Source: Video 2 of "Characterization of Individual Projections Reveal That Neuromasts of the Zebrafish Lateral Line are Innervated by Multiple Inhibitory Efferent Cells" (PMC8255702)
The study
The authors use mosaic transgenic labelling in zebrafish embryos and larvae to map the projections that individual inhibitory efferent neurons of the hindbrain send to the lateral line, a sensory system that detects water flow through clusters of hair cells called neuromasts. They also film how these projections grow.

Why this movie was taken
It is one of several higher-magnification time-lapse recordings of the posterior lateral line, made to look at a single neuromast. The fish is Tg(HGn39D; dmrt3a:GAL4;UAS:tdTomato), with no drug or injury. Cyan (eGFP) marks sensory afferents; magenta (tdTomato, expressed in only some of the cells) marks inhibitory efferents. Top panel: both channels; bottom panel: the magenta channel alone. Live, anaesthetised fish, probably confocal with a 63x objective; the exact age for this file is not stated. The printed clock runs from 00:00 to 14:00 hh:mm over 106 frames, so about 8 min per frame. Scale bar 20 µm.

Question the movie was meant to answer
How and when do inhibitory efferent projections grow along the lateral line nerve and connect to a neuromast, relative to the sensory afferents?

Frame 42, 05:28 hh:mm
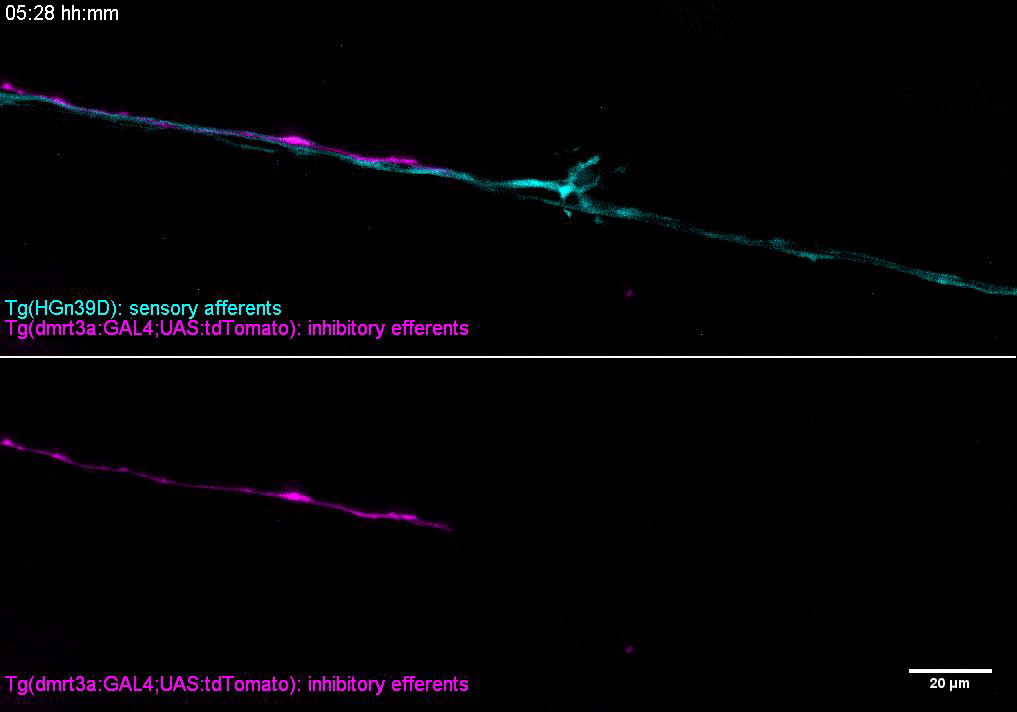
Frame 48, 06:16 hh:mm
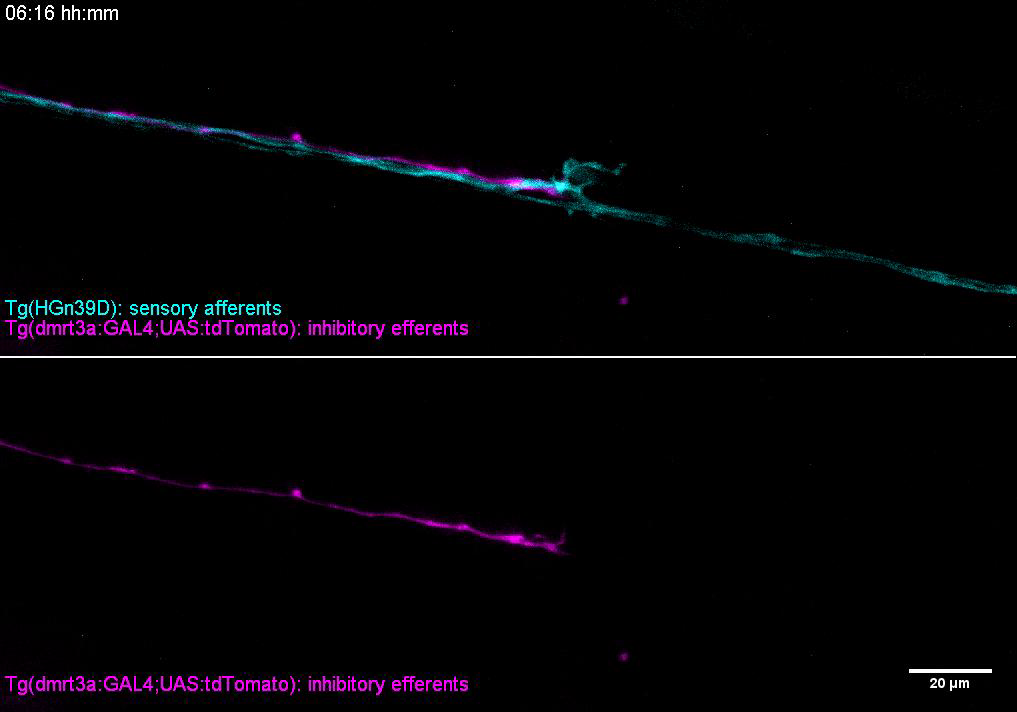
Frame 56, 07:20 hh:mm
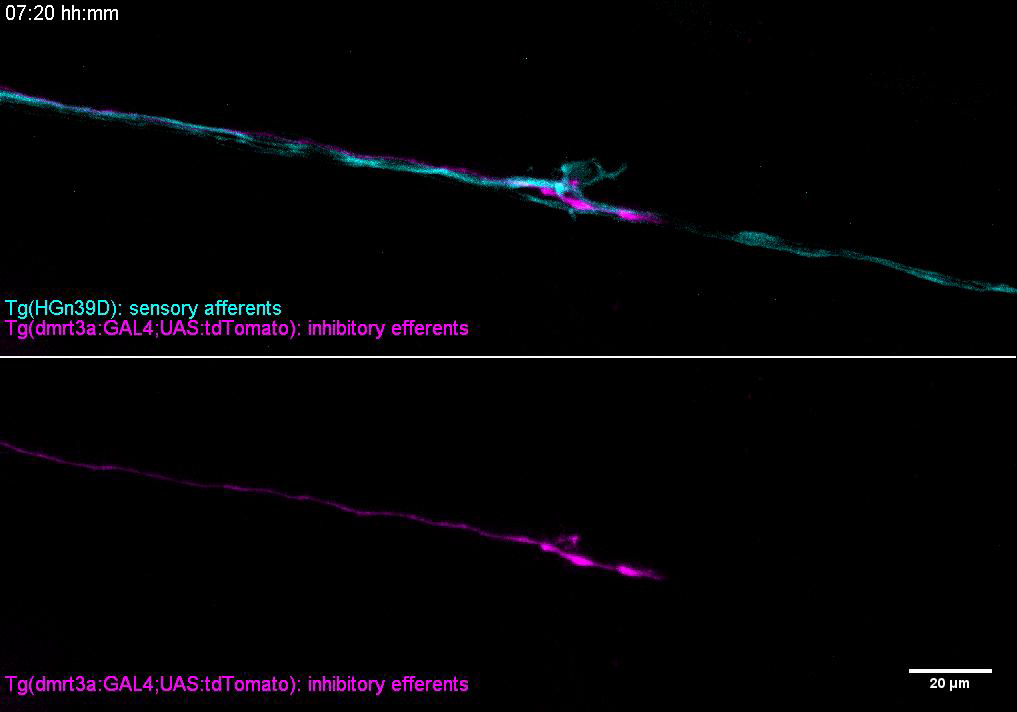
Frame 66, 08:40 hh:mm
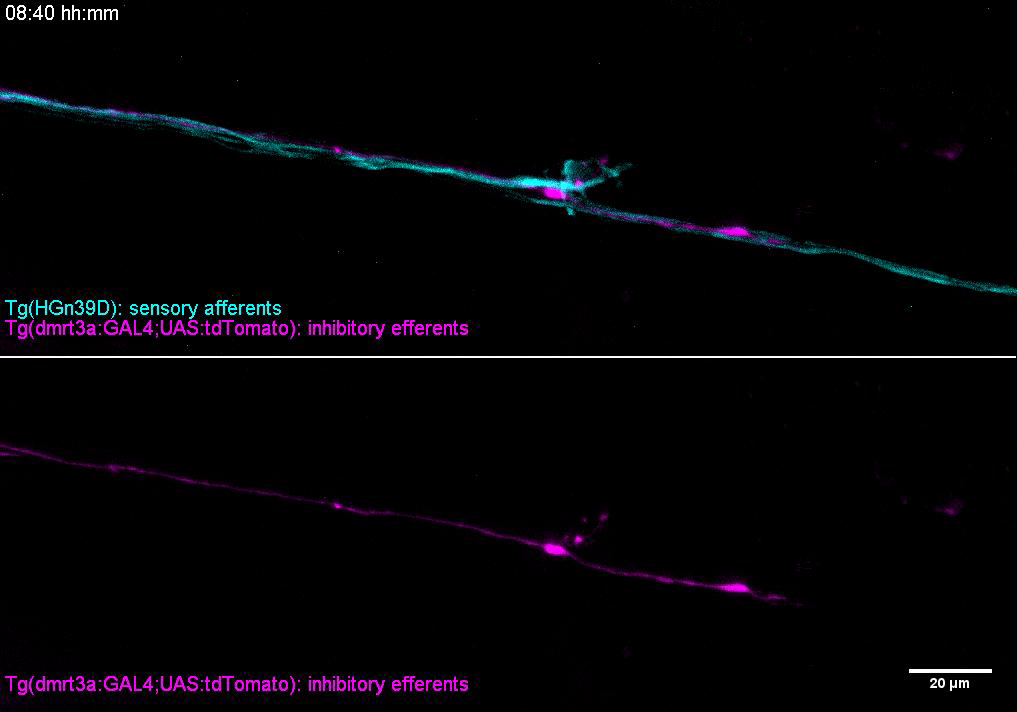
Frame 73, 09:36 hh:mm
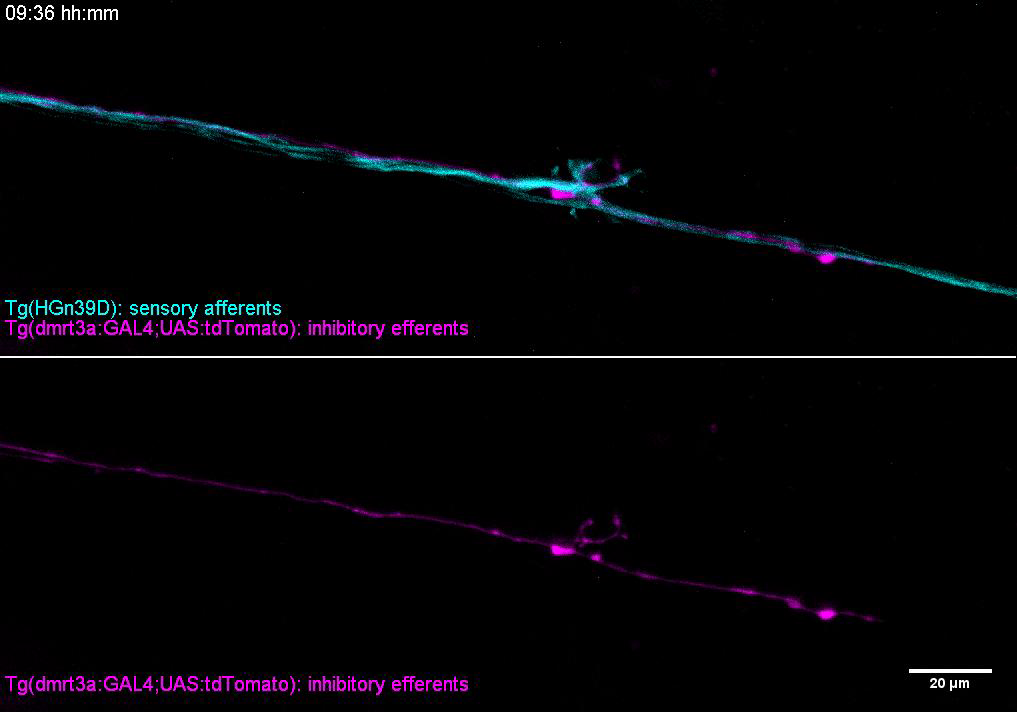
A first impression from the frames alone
The passing growth cone leaves a small tuft that becomes the neuromast collateral 1.5 to 3 hours later. Seen: the growth cone splays at 06:16, the main tip runs on by 06:32, the side process fades to a wisp near 06:40, then persists as a tuft about 5 µm across. It sends out beads from about 08:00 and forms two arms by 09:36, reaching about 15 µm. Inference: the branch site is set during passage by membrane left behind, and the terminal is built later, rather than by a new sprout from bare shaft. The near-disappearance at 06:40 leaves open that the first process was lost and a second grew at the same place.

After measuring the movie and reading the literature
Nerve side branch may start as tip passes
In one film, a growing nerve fibre put out a small side sprout as it passed a fish flow sensor, and a lasting side branch was clear beside that spot within 48 minutes, but the film cannot show that the first sprout survived, and the same early sprout was seen in only two of three passages filmed.

Two tests decide this finding and neither can be run here: following one process between 06:24 and 07:04 faster than every 8 minutes, and removing the neuromast before arrival. Continuity and cause are therefore untested.

Inhibitory efferent axons grow along the zebrafish lateral line nerve after the sensory afferents and give neuromasts side branches. The source paper says that here, and in Video 3, branching came several hours after the growth cone passed. The first reader proposed that the passing growth cone leaves a tuft that becomes the branch.

In the main movie the tip forks near the afferent stem at 06:16. This rests on shape: its side signal (50) is below the brightest control elsewhere on the shaft (98). At 06:24 it is above every control (67 vs 35). From 06:32 to 06:56 it is marginal, and at 06:56 below the control maximum (67 vs 85); area drops from 3.7 to 0.2 µm². At 07:04 a bead is clear (105 vs 59) and the tuft is retained afterwards. It sits about 3 µm distal to the first process, with a second prong near the original spot soon after. Reach is 5-6 µm until 07:36, 9.5 µm at 07:44, and about 11 µm with two arms by 09:36. Thus a lasting branch precursor is present within 48 minutes, and hours go to elaboration. The reader's refuting condition, a bare shaft in between, is neither met nor excluded.

Across the three filmed passages, early protrusion is seen in two, and side signal without a gap in one. In Video 4 signal beside the first neuromast exceeds controls in every frame f22-f49; this is zone signal, not one tracked process, with controls unmatched for shaft brightness, and the authors already report no delay there. Video 3 goes against the reading: several fibres pass at about 02:15, only a swelling remains, and the collateral rises at about 08:45-09:05. That film is dim and drifts, so a small tuft could be missed, but none was seen. Video 5 starts after passage and Video 1 is too coarse.

I prefer protrusion near the stem with turnover and later stabilisation, at about 50%; inherited membrane and an independent sprout are each about 22%. Stabilising short-lived protrusions is known in zebrafish motor axons. Figure 5 prints frames at 6h16 and 7h04 without remarking on the early process, and a 2026 paper repeats the hours-late description. What is left as new is a correction for one neuromast in one film.

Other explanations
1. The same membrane left by the growth cone persists and becomes the collateral (the reader's reading). For: near-coincident site; wisps at f50-f52; no gap in zone signal in Video 4. Against: 0.2 µm² at f50, f50-f53 not securely above control, bead ~3 µm distal, no tuft in Video 3. About 22%.

2. The first process was an ordinary transient filopodium and the collateral an independent sprout. For: side signals as bright occur at other shaft sites at f47, f48 and f53 and vanish; zebrafish motor axon protrusions mostly live under 30 min and ~5% become branches (PMC3549987); Video 3's collateral has no visible early tuft. Against: a lasting tuft close to the same stem by 48 min; Video 4. About 22%.

3. Bleed-through, compression or halo. It may account for the f50-f52 wisp. Against it for the splay and tuft: both are in the magenta-only panel, and the tuft grows and is absent from shaft controls. About 3%.

4. A second efferent axon makes the collateral. Fig 5's legend calls it a single process; a second dim strand is visible only at the far left, late. About 3%.

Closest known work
Nearest opened: PMC8255702 (the source): same movie, branch site and delayed branching. Left as new: a side process at passage and a tuft by 48 min in Video 2, so 'several hours' describes elaboration in this one case. Its 'no delay' for Video 4 already covers the Video 4 result.

PMC13061224 (opened by keyword): 2026 study of these efferents; cites collaterals appearing hours after passage and suggests Artemin as attractant; no early precursor in the passages found.

PMC3549987 (opened): zebrafish motor axons, live; growth cone bifurcation first, then collaterals by stabilising short-lived protrusions. Same principle, different neuron, not tied to passing a sensory organ.

PMC8714070 (search opening only): branch stability in mouse hippocampal neurons depends on precursor type.

PMC12848573 (search opening only): regenerating lateral line axons leave the nerve at specific branch points.

From memory, unchecked: paused cortical growth cones leaving remnants that mark later collateral sites (Szebenyi et al. 1998), the closest concept; searches 24, 29, 30 and 40 did not return it.

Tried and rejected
First crops cut off the tuft and Video 3's upper field and were replaced. The tip tracker failed at f50-f51 and often later, so its post-pass speeds are discarded. Centroids in f51-f54 are contaminated by the saturated shaft; position is taken from two-panel images. Top-panel red carries noise where cyan is bright, so it is only a cross-check. Intensities are not treated as protein amount (compressed, locally saturated). Video 3's retained swelling was not counted as a tuft. The generalisation to delayed efferent collaterals as a class was dropped.

